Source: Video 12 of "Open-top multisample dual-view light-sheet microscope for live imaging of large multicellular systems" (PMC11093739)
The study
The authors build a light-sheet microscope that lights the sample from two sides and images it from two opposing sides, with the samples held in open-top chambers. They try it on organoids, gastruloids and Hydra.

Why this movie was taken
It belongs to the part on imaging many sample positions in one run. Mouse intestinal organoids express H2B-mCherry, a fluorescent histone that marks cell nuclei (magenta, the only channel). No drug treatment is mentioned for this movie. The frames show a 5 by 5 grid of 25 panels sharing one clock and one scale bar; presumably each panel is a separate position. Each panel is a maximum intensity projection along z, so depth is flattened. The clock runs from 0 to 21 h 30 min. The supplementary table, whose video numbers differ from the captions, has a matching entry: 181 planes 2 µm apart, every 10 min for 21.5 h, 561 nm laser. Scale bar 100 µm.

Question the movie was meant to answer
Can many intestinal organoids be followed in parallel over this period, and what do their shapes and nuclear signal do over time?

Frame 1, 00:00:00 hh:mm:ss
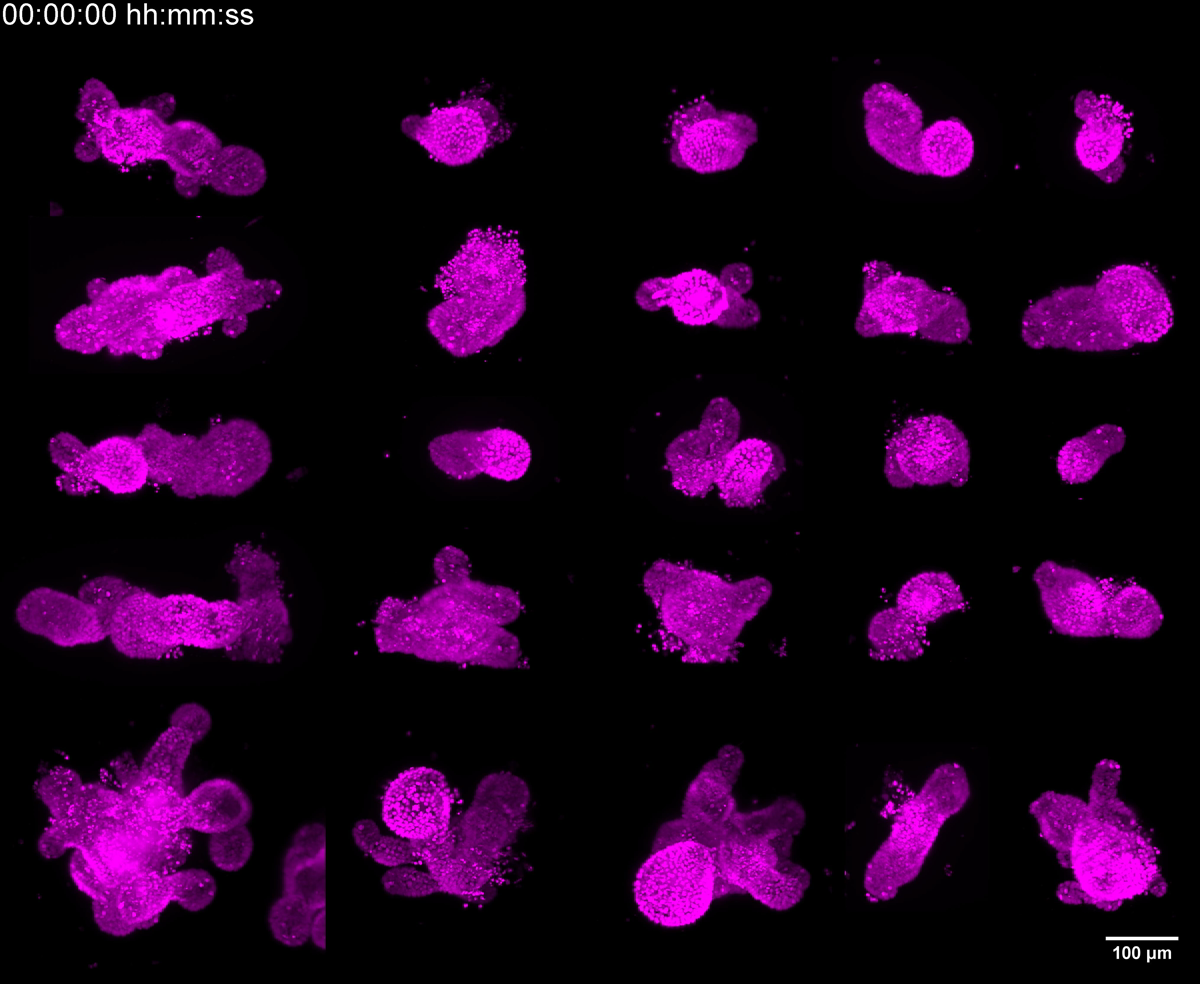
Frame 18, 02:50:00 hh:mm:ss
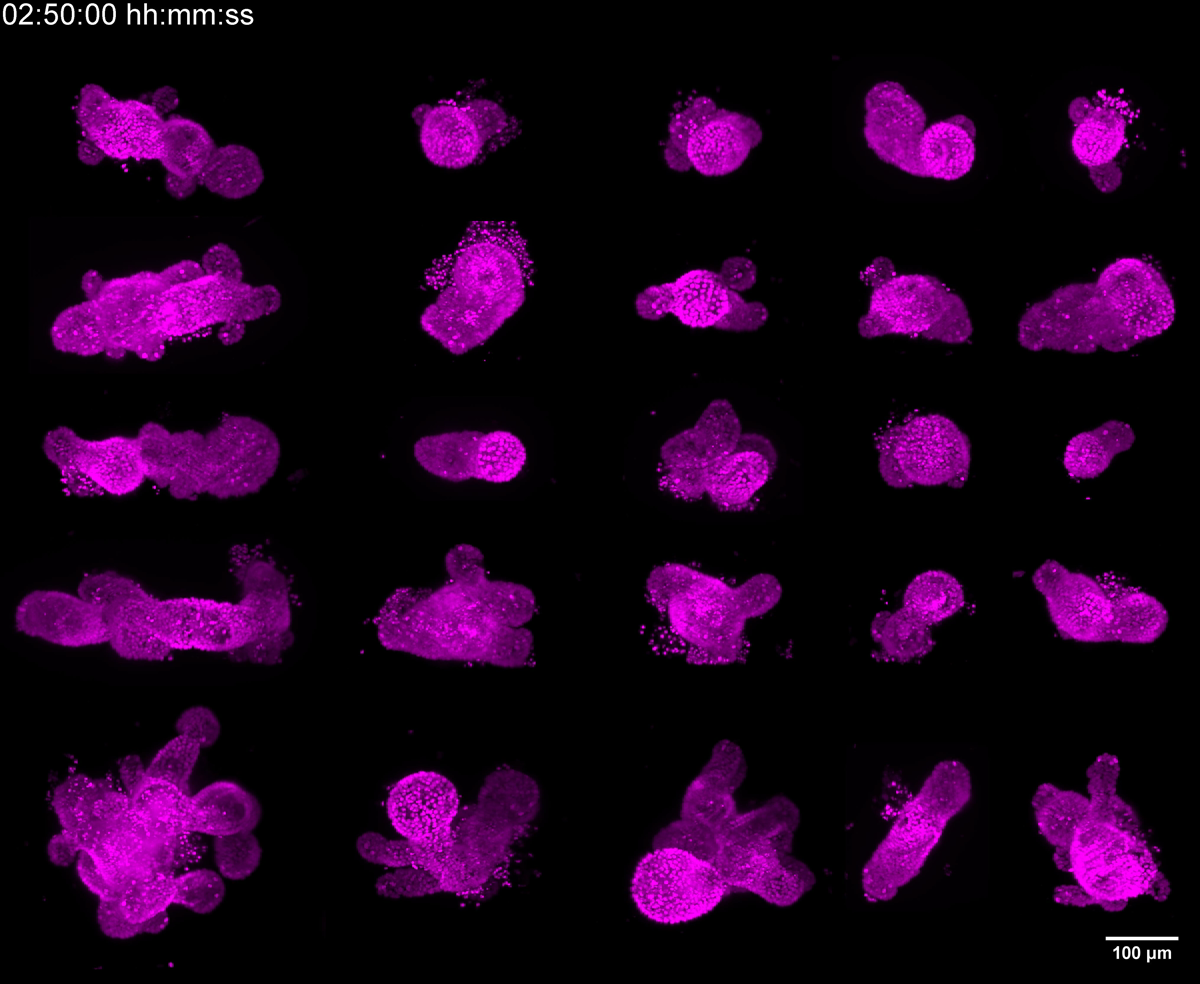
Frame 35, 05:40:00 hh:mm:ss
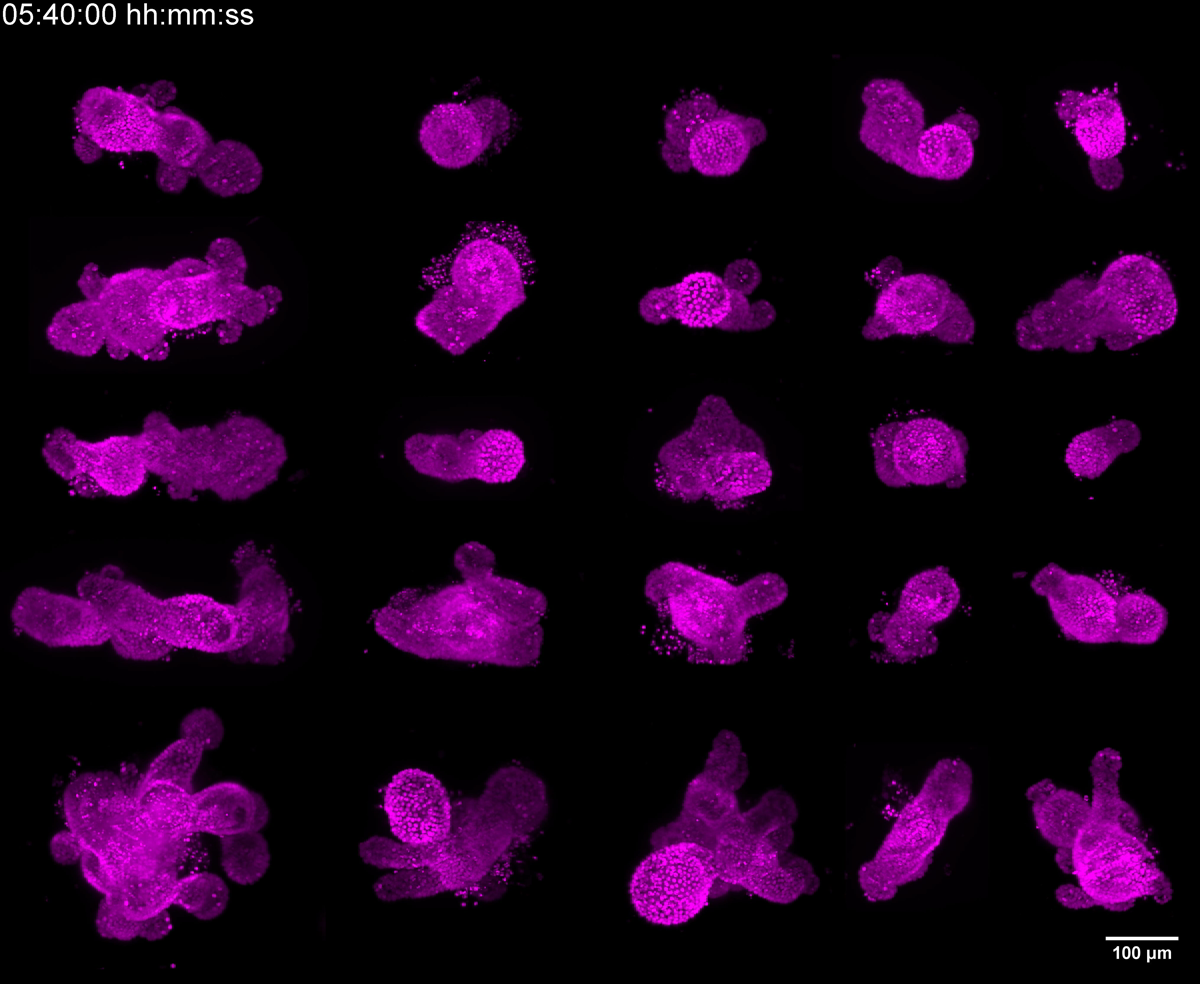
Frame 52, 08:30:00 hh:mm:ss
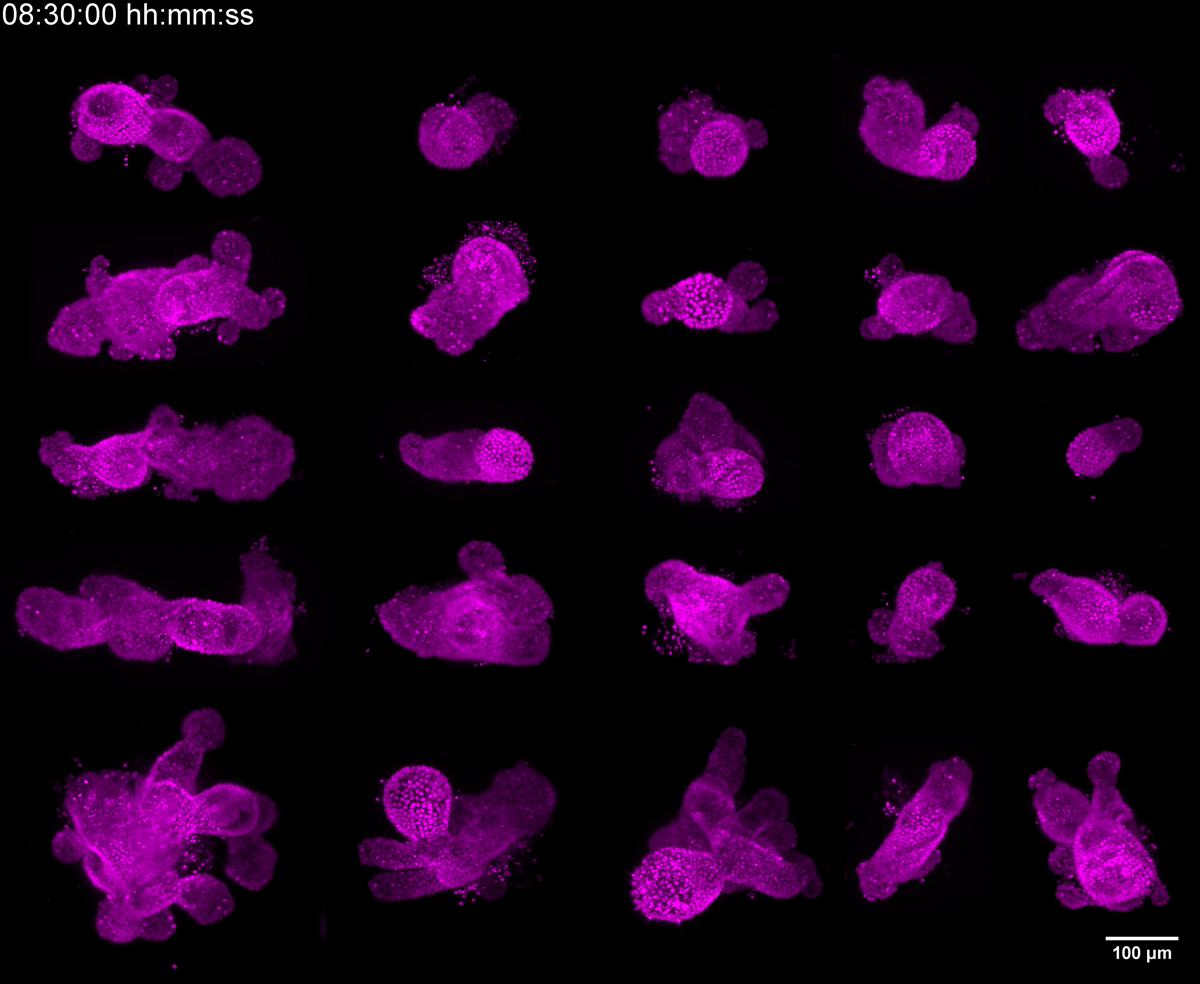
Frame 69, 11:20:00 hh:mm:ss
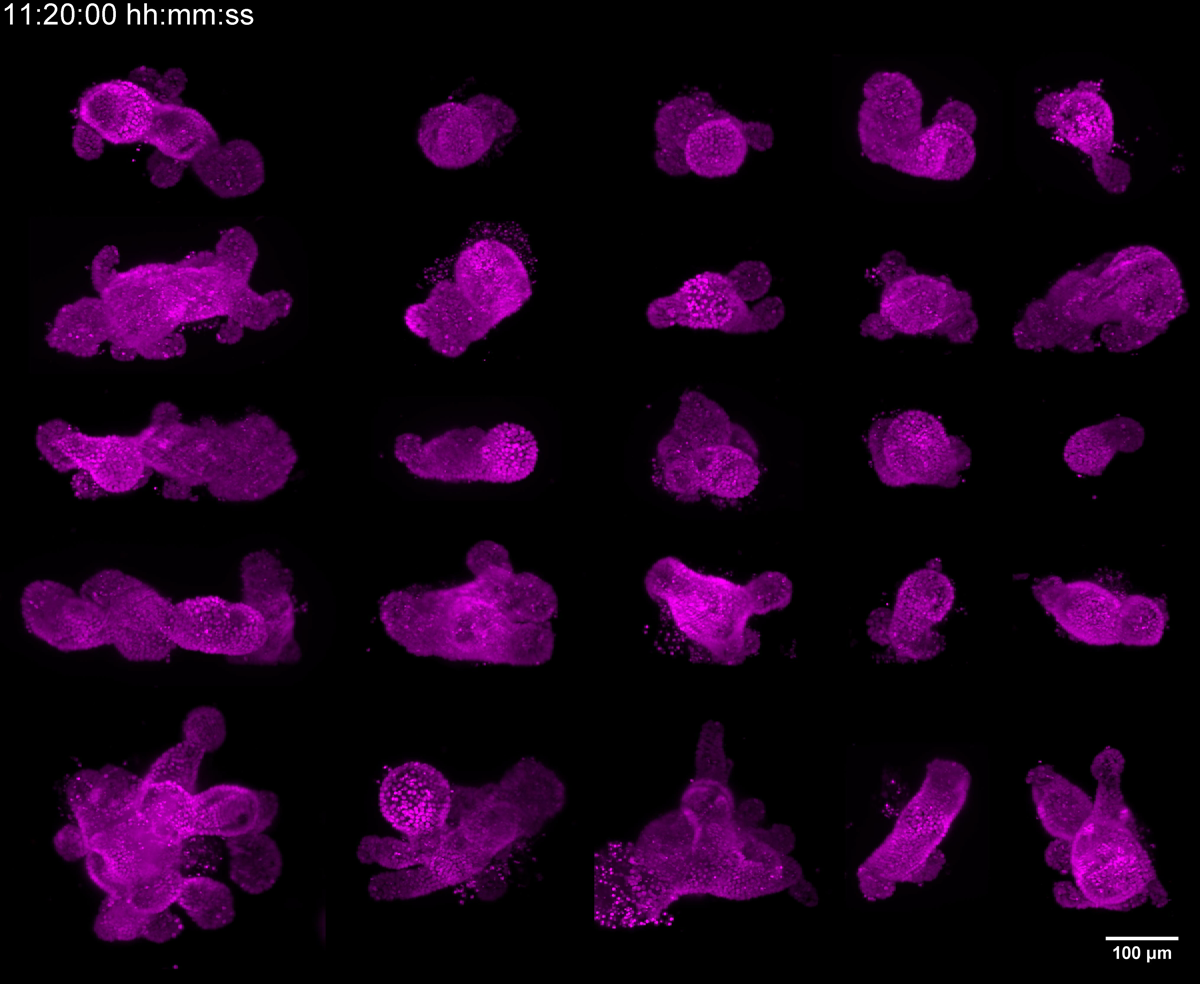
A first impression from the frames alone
The failing dome tapers and recovers once, then tapers again before it comes apart. The dome draws out toward the budded body from about 02:50 to 04:20, is round again by 05:40, tapers a second time after about 07:30, becomes ragged near 10:10 and has scattered its nuclei by 11:20. Individual nuclei already stick out of its outline around 08:10-08:30. Inference: the reversible taper may be an early sign of a weakening wall or a partly opened neck, with the second episode passing a point of no return. One organoid with two episodes cannot establish a precursor, and several other domes tapered or creased without failing.

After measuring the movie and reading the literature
A recurring bulge taper is a rotating dome
In one of 25 imaged gut organoids, a round dome seems to stretch and recover because its cells circle at about 60 degrees per hour and carry a lopsided side in and out of view; the circling slows over the same hours in which the dome's edge first turns ragged, before it scatters.

The first reader saw a dome on a budded mouse intestinal organoid draw out, recover, draw out again and fall apart, and suggested a weakening wall. The tapers are real in this one dome, but that reading of them is not supported.

The dome is already tapered at frame 1. It is near-round at frames 11-13, tapers from frame 15, is round at about frames 38-43 and tapers again from frame 45-47. In the second episode the direction sweeps from about -12 to 49 degrees, then restarts near -6 degrees at frame 46, five hours after its previous start.

The nuclei show why. Matching their pattern on a sphere gives a consistent rotation in 7 of 7 windows of frames 1-43, at 50-70 degrees per hour, well above mismatched frames. The method recovers a synthetic rotation and flips sign under time reversal. The arm and buds stay in register while the dome does not. Taper direction alone, about the nuclear axis, gives 12-13 degrees per frame; the nuclei give 9.5-11. Only 2% of random axes fit as well, and no axis fits without rotation. The simplest account is an epithelium circling about an axis toward the body, with a lopsided side carried in and out of profile.

Some results count against me. Integrated rotations predict the direction poorly, especially the third start, and the reverse sense fits only moderately worse. Depth, neck and lumen cannot be seen in a projection.

Something does change before failure. Rotation falls to about 36 degrees per hour by frames 47-50 and under 30 by 51-58, and its direction is then lost. Roughness and low-signal gaps rise from about frame 49, the dome swells from frame 59, and nuclei scatter by frame 69. The order of slowing and loosening in one dome shows no cause.

Comparison domes are few. Row 5 column 2 tapers by eye at frames 12-24 and survives; it shows no clear rotation then and some later. So tapering does not imply failure, nor always rotation. Row 1 column 4 turns weakly until about frame 36, then stops, and survives. Of 23 round regions screened, sustained strong rotation is clear only in the target.

The paper presents this movie as proof of parallel imaging; passages and figures read do not report organoid rotation. Rotating epithelial organoids are known. What is left as new is one dome turning on a still body and slowing as it fails. The original z-stacks could settle the axis, the neck and the order of events.

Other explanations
1. Reversible weakening or partly opened neck (first reader), about 7% as cause of the recurring taper. For: the last taper does pass into failure; nuclei look continuous from dome to arm at frames 23-31. Against: taper at frame 1 without failure; direction sweeps at close to the nuclear rate and fixed directions fit badly; R changes little.
2. Whole-organoid rotation or drift, under 2%. Against: arm and buds stay at 0.8-0.9 correlation.
3. Pulsing by lumen pressure, about 3%. For: R oscillates by roughly 8%. Against: does not explain a directional sweep.
4. Separate cyst touching or fusing, rather than a dome on a neck, about 25%; compatible with the rotation finding. For: sharp boundary when round. Against: continuous nuclei. Needs z.
5. Tapering as a failure precursor, under 10%. Against, 1 dome by eye: row 5 col 2 tapers at frames 12-24 and survives to the end. Note against my own account: at frames 13-23 that dome shows no clear rotation (0-2.5 deg/frame, one grid step), so a taper can also arise without rotation.

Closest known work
- PMC7903752 (passages opened), nearest: light-sheet nuclear tracking shows uniform rotation of the epithelial monolayer in pancreas and cholangiocarcinoma organoids, one rotating beside a non-rotating neighbour; also fusion, rupture and size oscillation. Left as new: a dome turning on a static budded body of one mouse intestinal organoid, the taper as a by-product, and slowing before breakdown (1 dome).
- PMC6514079 (passages opened): rotation in the majority of non-migrating chicken intestinal organoids, with fusion; cites human gastric spheroids that rupture, rotate and fuse (Sebrell et al. 2018, not opened). Differs: whole organoids; no link from slowing to failure in the passages read.
- PMC4686989 (abstract opening only): model of coherent angular motion in confined sheets.
- PMC8115695 (abstract opening only): collective back-and-forth motion in mammary organoid branches, not rotation.

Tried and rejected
- Threshold segmentation merged dome and arm; replaced by a free-side circle fit.
- Integrating per-frame rotations predicted taper direction weakly; replaced by windowed rotations and a cone fit.
- Self-correlation of taper angle returned no values.
- Other rotators, retested with nulls, were weaker than a check suggested. Row 1 col 4: 60-90 deg/h in 4 windows to frame 36, but peaks only 0.09-0.11 above zero shift; near zero after 37. Row 5 col 2: a consistent vector in windows 37, 43 and 67, none clear at 13-31 or 101. Row 2 col 3: far above zero shift at 25-43 but the vector flips sign. Row 3 col 2: inconsistent vectors.
- Shared handedness across domes: dropped, too few rotators.
- Dome volume cannot be measured from projections.
- Searches on chirality, gastric spheroids and mouse enteroid rotation gave nothing closer.

